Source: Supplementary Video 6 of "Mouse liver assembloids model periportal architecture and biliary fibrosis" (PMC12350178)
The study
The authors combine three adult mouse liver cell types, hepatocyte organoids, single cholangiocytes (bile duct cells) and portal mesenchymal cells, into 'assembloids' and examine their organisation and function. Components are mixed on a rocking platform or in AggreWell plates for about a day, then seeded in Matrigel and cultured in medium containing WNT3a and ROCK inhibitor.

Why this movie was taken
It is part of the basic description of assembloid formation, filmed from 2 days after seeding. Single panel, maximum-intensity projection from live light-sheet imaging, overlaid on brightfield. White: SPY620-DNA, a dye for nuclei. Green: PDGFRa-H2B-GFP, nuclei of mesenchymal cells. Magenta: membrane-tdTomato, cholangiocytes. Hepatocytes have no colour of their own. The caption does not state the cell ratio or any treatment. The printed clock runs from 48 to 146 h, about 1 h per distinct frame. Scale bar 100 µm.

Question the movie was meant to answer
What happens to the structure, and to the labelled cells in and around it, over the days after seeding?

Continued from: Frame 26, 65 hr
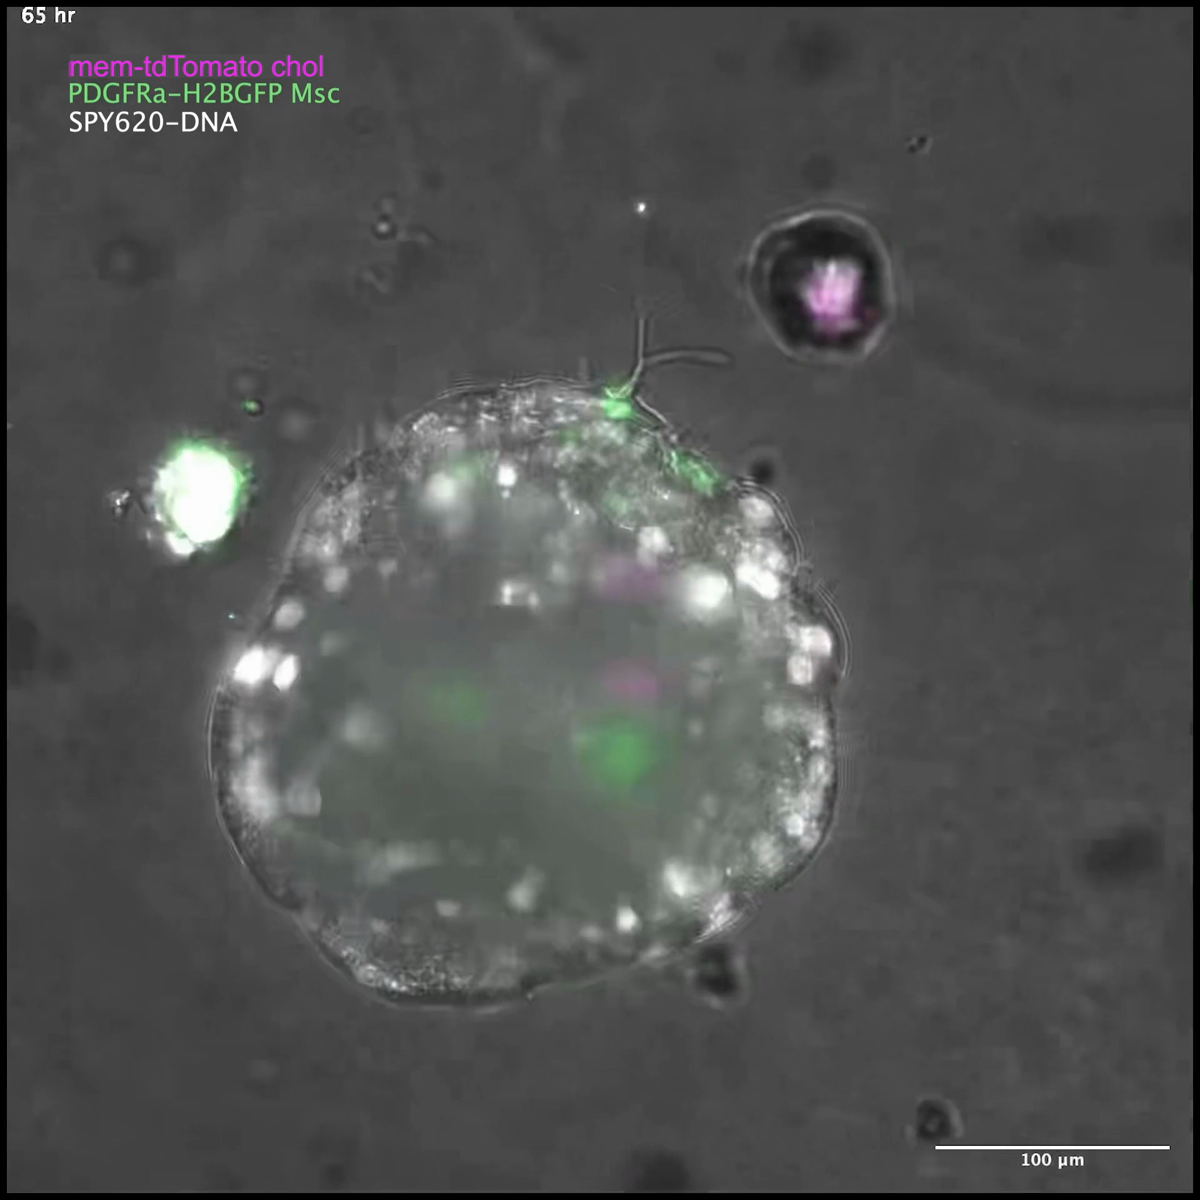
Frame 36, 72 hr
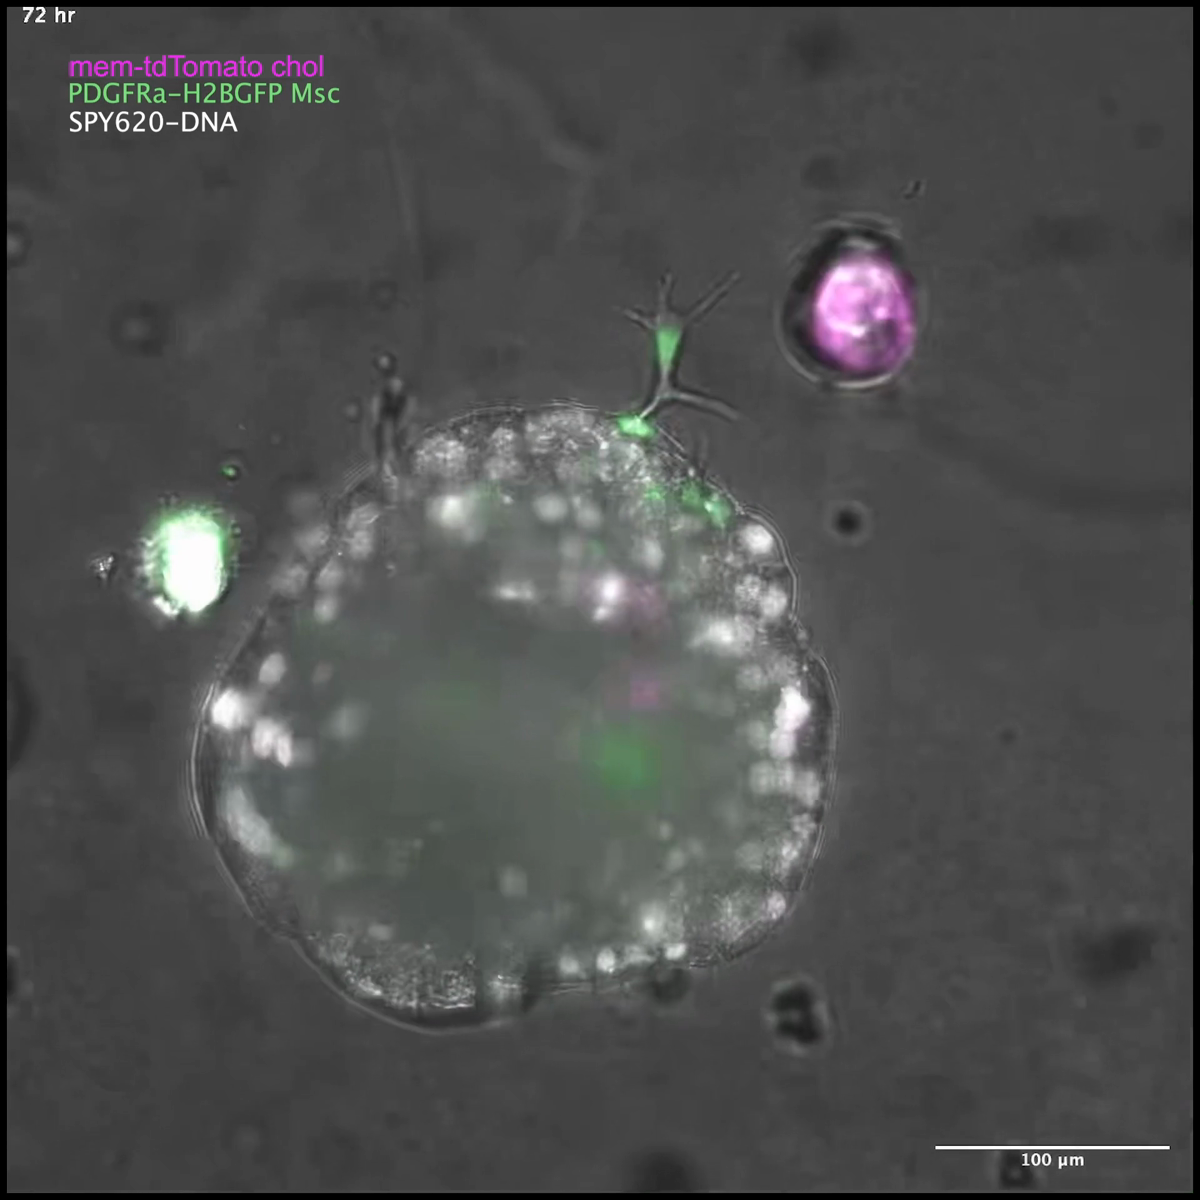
A mesenchymal cell leaves the hepatocyte surface and moves into the gel. From about 69 h, PDGFRa-H2B-GFP signal enters the process built earlier, and by 72 h an elongated, wedge-shaped nucleus sits in its shaft, about 35 µm from the nucleus still at the surface. This is probably nuclear translocation along an established leading process, with the nucleus squeezed by the narrow passage. Ahead of it, the tip splits into several thin arms, which probably probe the matrix.

I earlier said the nucleus stayed behind; two overlapping nuclei, or a division missed between frames, could supply the one that left. Because H2B-GFP marks nuclei only, its arrival is the best evidence yet that the process is mesenchymal. The arms still diverge, and none reaches the satellite. A second outgrowth rises from the shoulder facing the mesenchymal clump, reaching roughly 40 µm as parallel shafts by 69 h and looking beaded by 72 h. No GFP nucleus is visible in it, so its identity is open, but outgrowth is not confined to the cholangiocyte side.

In the satellite, tdTomato again fills most of the body by 69 h, which argues against lasting cell collapse. The mesenchymal clump keeps its gap, and the hepatocyte mass does not measurably grow.

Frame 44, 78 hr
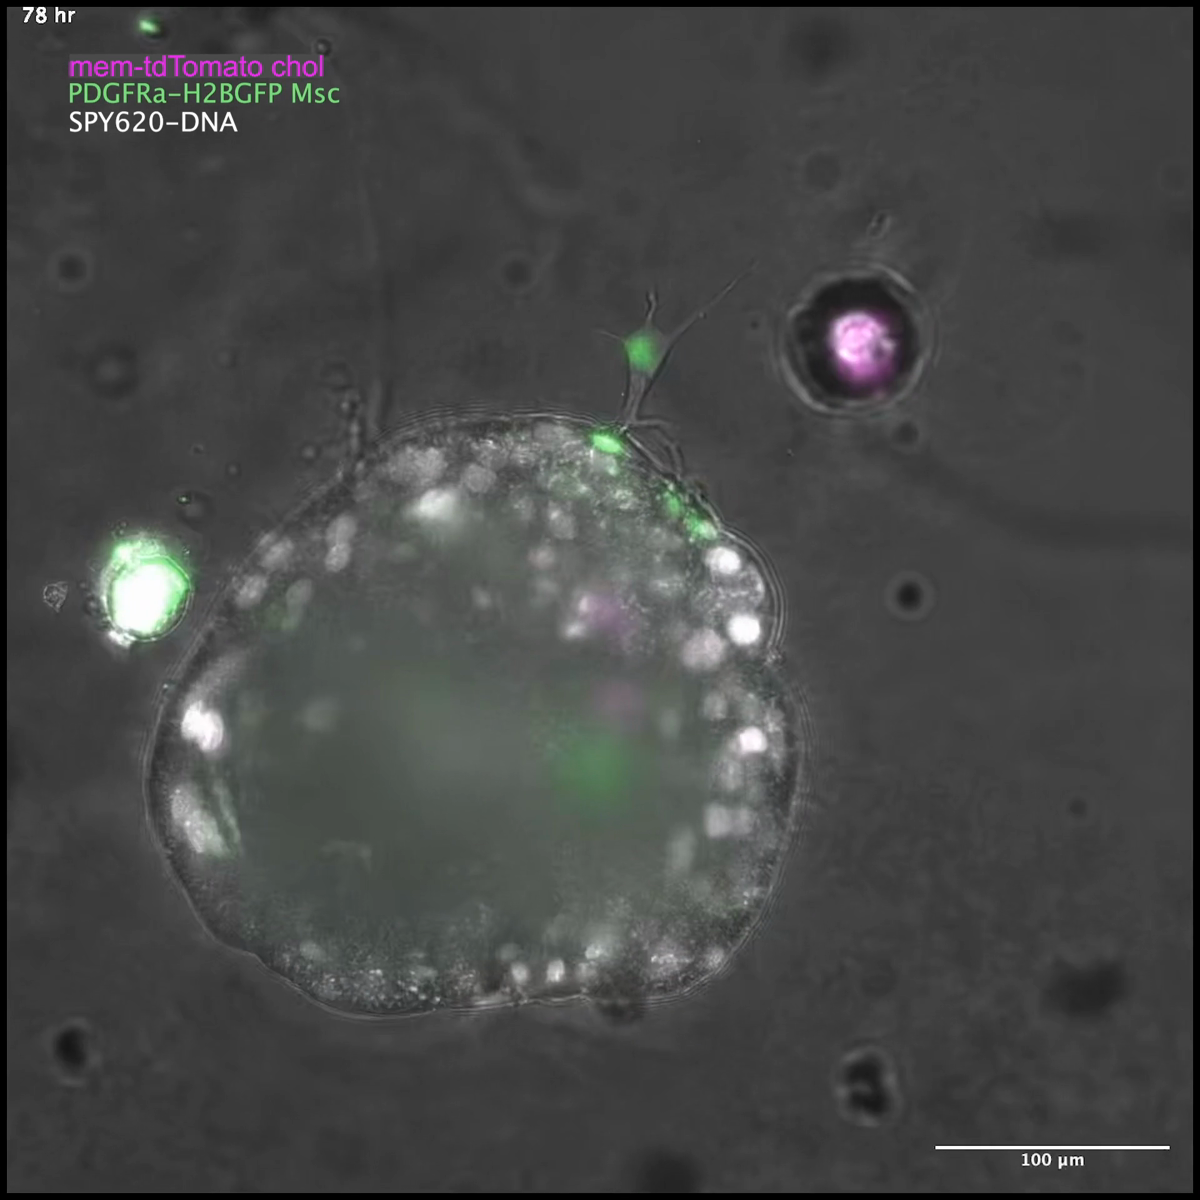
The escaping mesenchymal cell slows and remodels its protrusions. Its PDGFRa-H2B-GFP nucleus gains less than 10 µm from the nucleus still at the hepatocyte surface, and its wedge shape rounds up, which suggests less squeezing in the shaft. The forward arms become finer and one lengthens, yet its tip stays 20-25 µm from the satellite. The lower arm instead ends up lying against the hepatocyte surface, beside the other marginal mesenchymal nuclei. The cell is probably still exploring, with adhesions towards both gel and assembloid.

Faint, thin GFP streaks emerge along the opposite flank from about 75 h, roughly parallel to the surface. They are probably flattened mesenchymal nuclei brought into view by slight rolling, so mesenchyme may not be confined to the cholangiocyte side. The nearby mesenchymal clump rounds up and its gap narrows to about 10-15 µm, without contact.

The satellite's tdTomato contracts centrally again inside a similar-sized outline. This recurrence fits shifting depth or rotation, but reversible cell retraction remains possible. The hepatocyte mass still does not clearly grow.

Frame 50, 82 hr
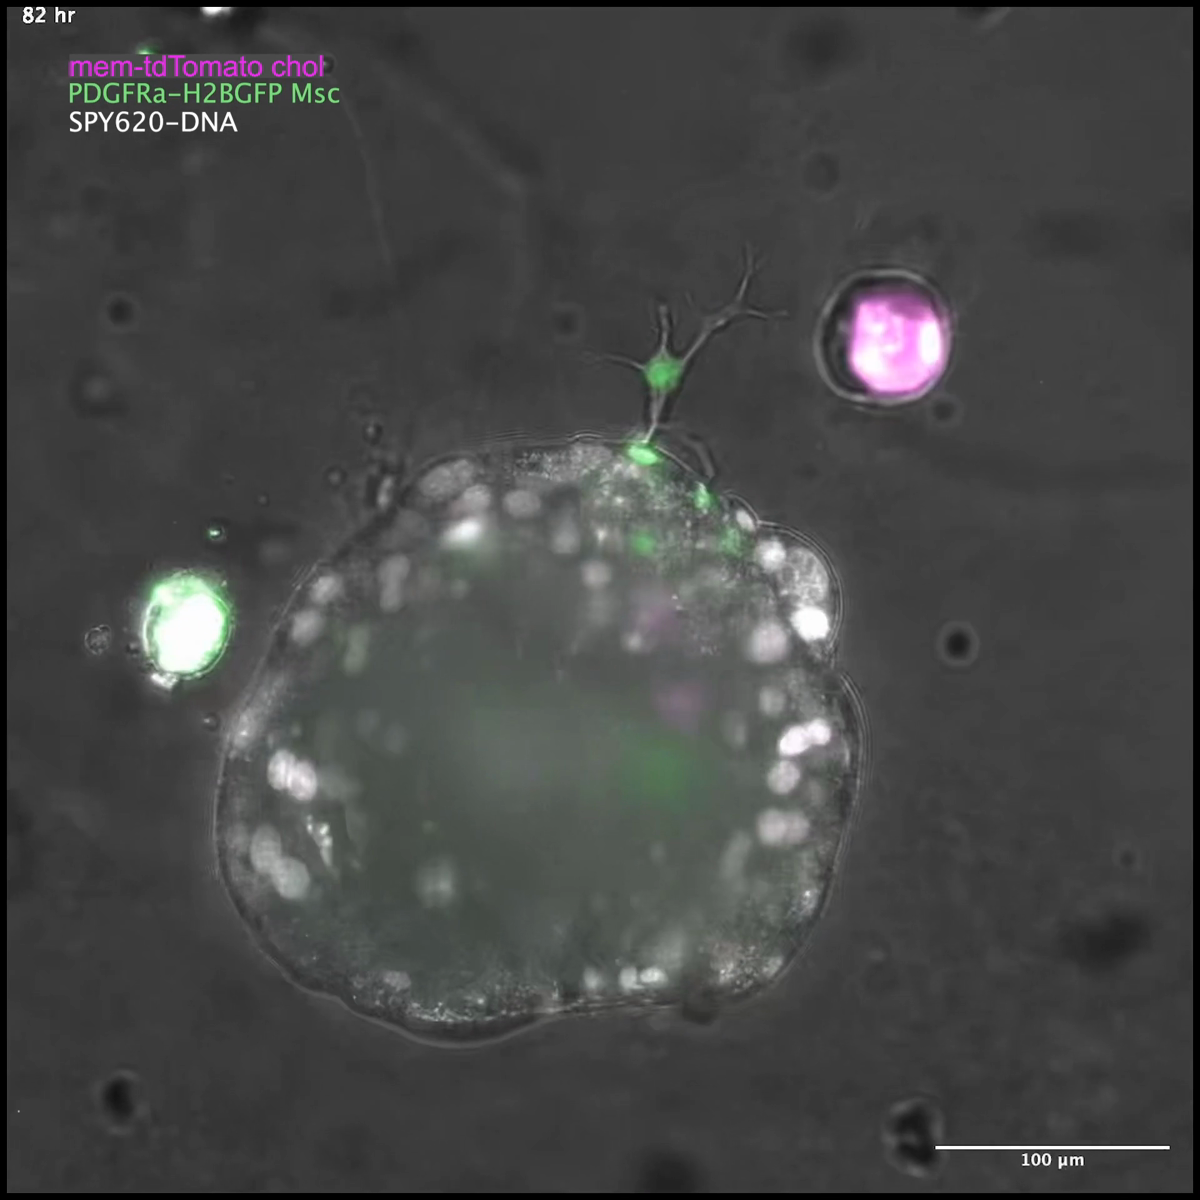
The mesenchymal cell stops advancing and rebuilds its leading edge instead. Its PDGFRa-H2B-GFP nucleus slips back roughly 5-10 µm towards the one still at the hepatocyte surface. By 82 h the longest arm has thickened near the cell and forked at its tip, with one branch about 15 µm from the satellite cholangiocytes. The other branches point elsewhere, so it is probably still searching and anchored at the rear; tension along the process could draw the nucleus back.

The hepatocyte mass turns by a few degrees and probably rolls, revealing new peripheral nuclei without measurable growth. Several lie in close pairs, which fits binucleate hepatocytes as well as recent division; no mitotic figure is clear. The GFP streaks on the opposite flank become a speckled strand with DNA signal, weakening my flattened-nuclei reading; a fragmenting cell or trapped dye is possible.

The satellite's tdTomato spreads again within an unchanged outline as its rim changes focus, favouring depth or rotation over cell expansion. The mesenchymal clump remains separate.

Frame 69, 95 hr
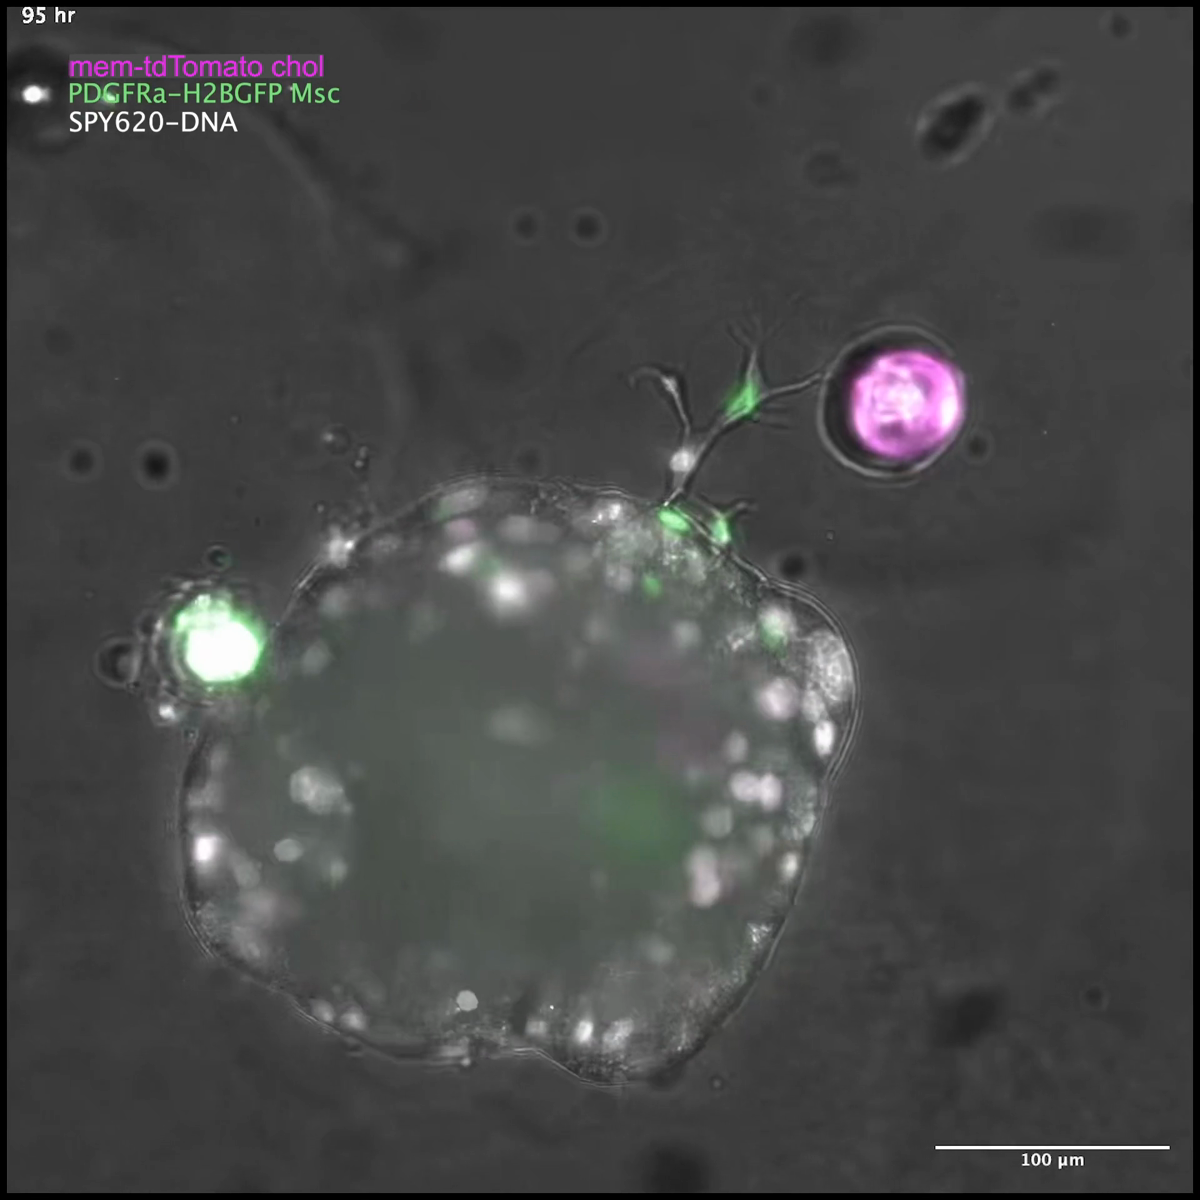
The mesenchyme advances towards the satellite and now appears to touch it. Between 82 and 86 h the leading PDGFRa-H2B-GFP nucleus goes from about 35 to 60 µm from the surface nucleus, entering the satellite-facing arm, then largely stalls. By 95 h one branch ends on the satellite's rim in projection, while others still point elsewhere. This is the best support yet for a bridge, but not proof of adhesion or directed attraction; the satellite is not clearly drawn in.

From 84 h a DNA-positive, GFP-negative body occupies the shaft behind and bears the other major arm. My single-cell reading of this structure was therefore probably wrong. The follower may be mesenchyme with low or no reporter, though its identity is unknown. A neighbouring marginal mesenchymal cell also extends short protrusions.

The mesenchymal clump reaches the hepatocyte surface by about 93 h but stays rounded, so it has docked without integrating. The satellite's tdTomato body becomes rounder and its outline slightly larger, consistent with modest cyst growth or a focus shift.

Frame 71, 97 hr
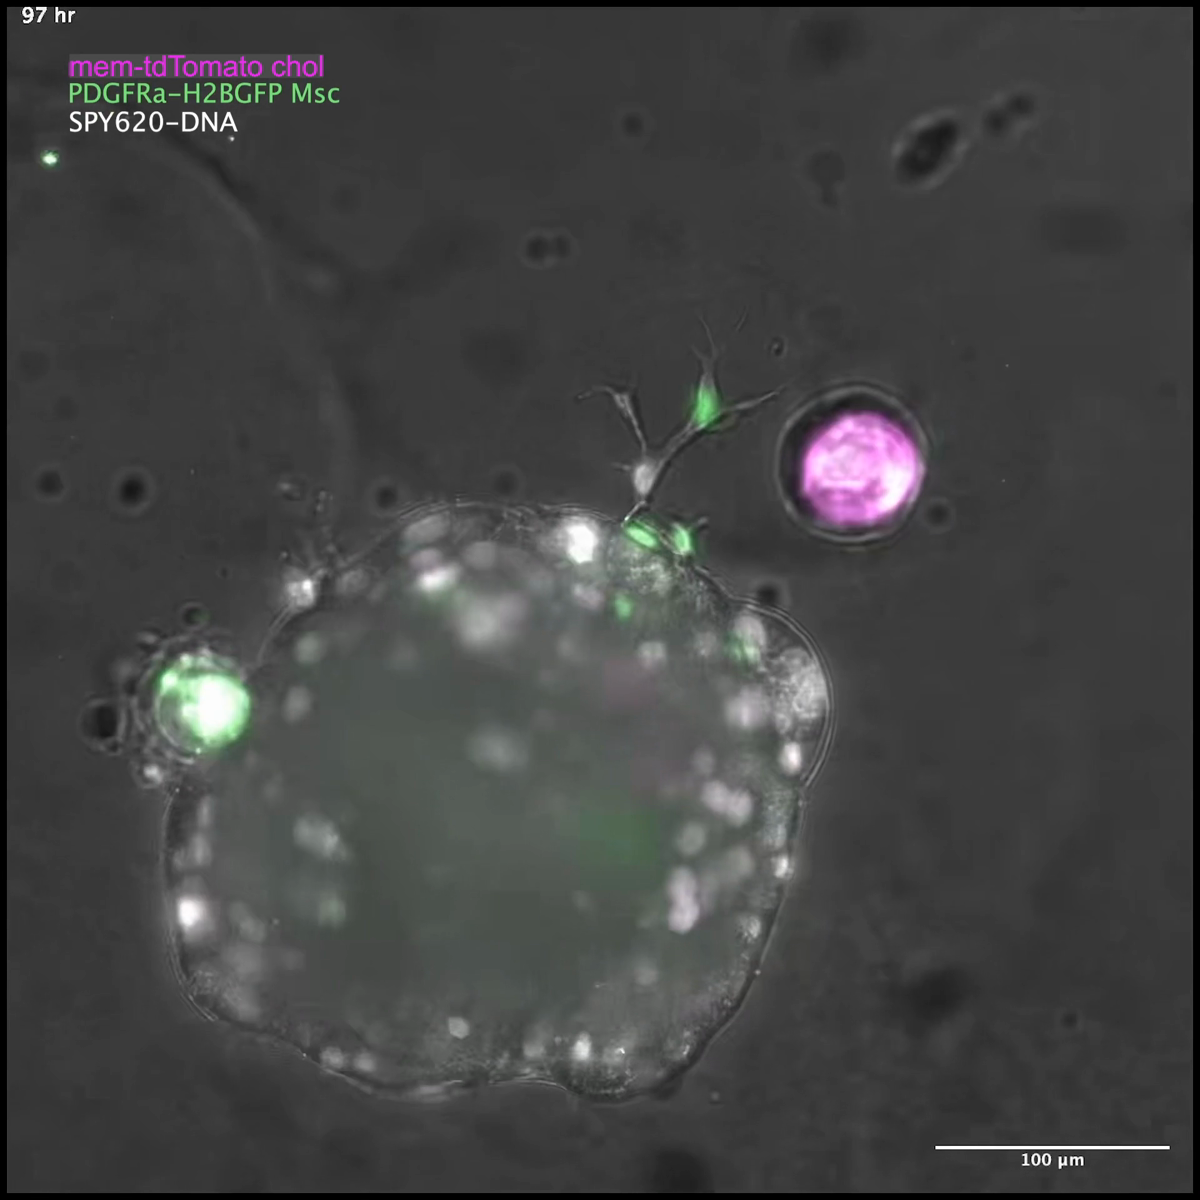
The satellite cholangiocytes shift toward the hepatocyte mass and away from the mesenchymal tip that seemed to reach them. Mostly after 96 h, the gap to the hepatocyte surface shrinks by about 15-20 µm, while the branch ends roughly 10 µm short of the satellite's rim. The branch barely shortens and the leading PDGFRa-H2B-GFP nucleus stays about 60 µm from the surface nucleus, so the mesenchyme neither retreats nor reels the satellite in. My bridge reading now looks too strong: any contact was weak, or only an overlap in projection. A particle beside the satellite travels with it, which points to moving matrix, perhaps deformed by traction from the assembloid, though passive gel settling is possible.

The hepatocyte mass turns by a few degrees, and the mesenchymal clump keeps its place beside the same peripheral nucleus, supporting mechanical coupling at the docking site, directly or through gel. DNA signal sharpens in one nucleus near the surface while a neighbour blurs, which fits slight rolling better than chromatin condensation.

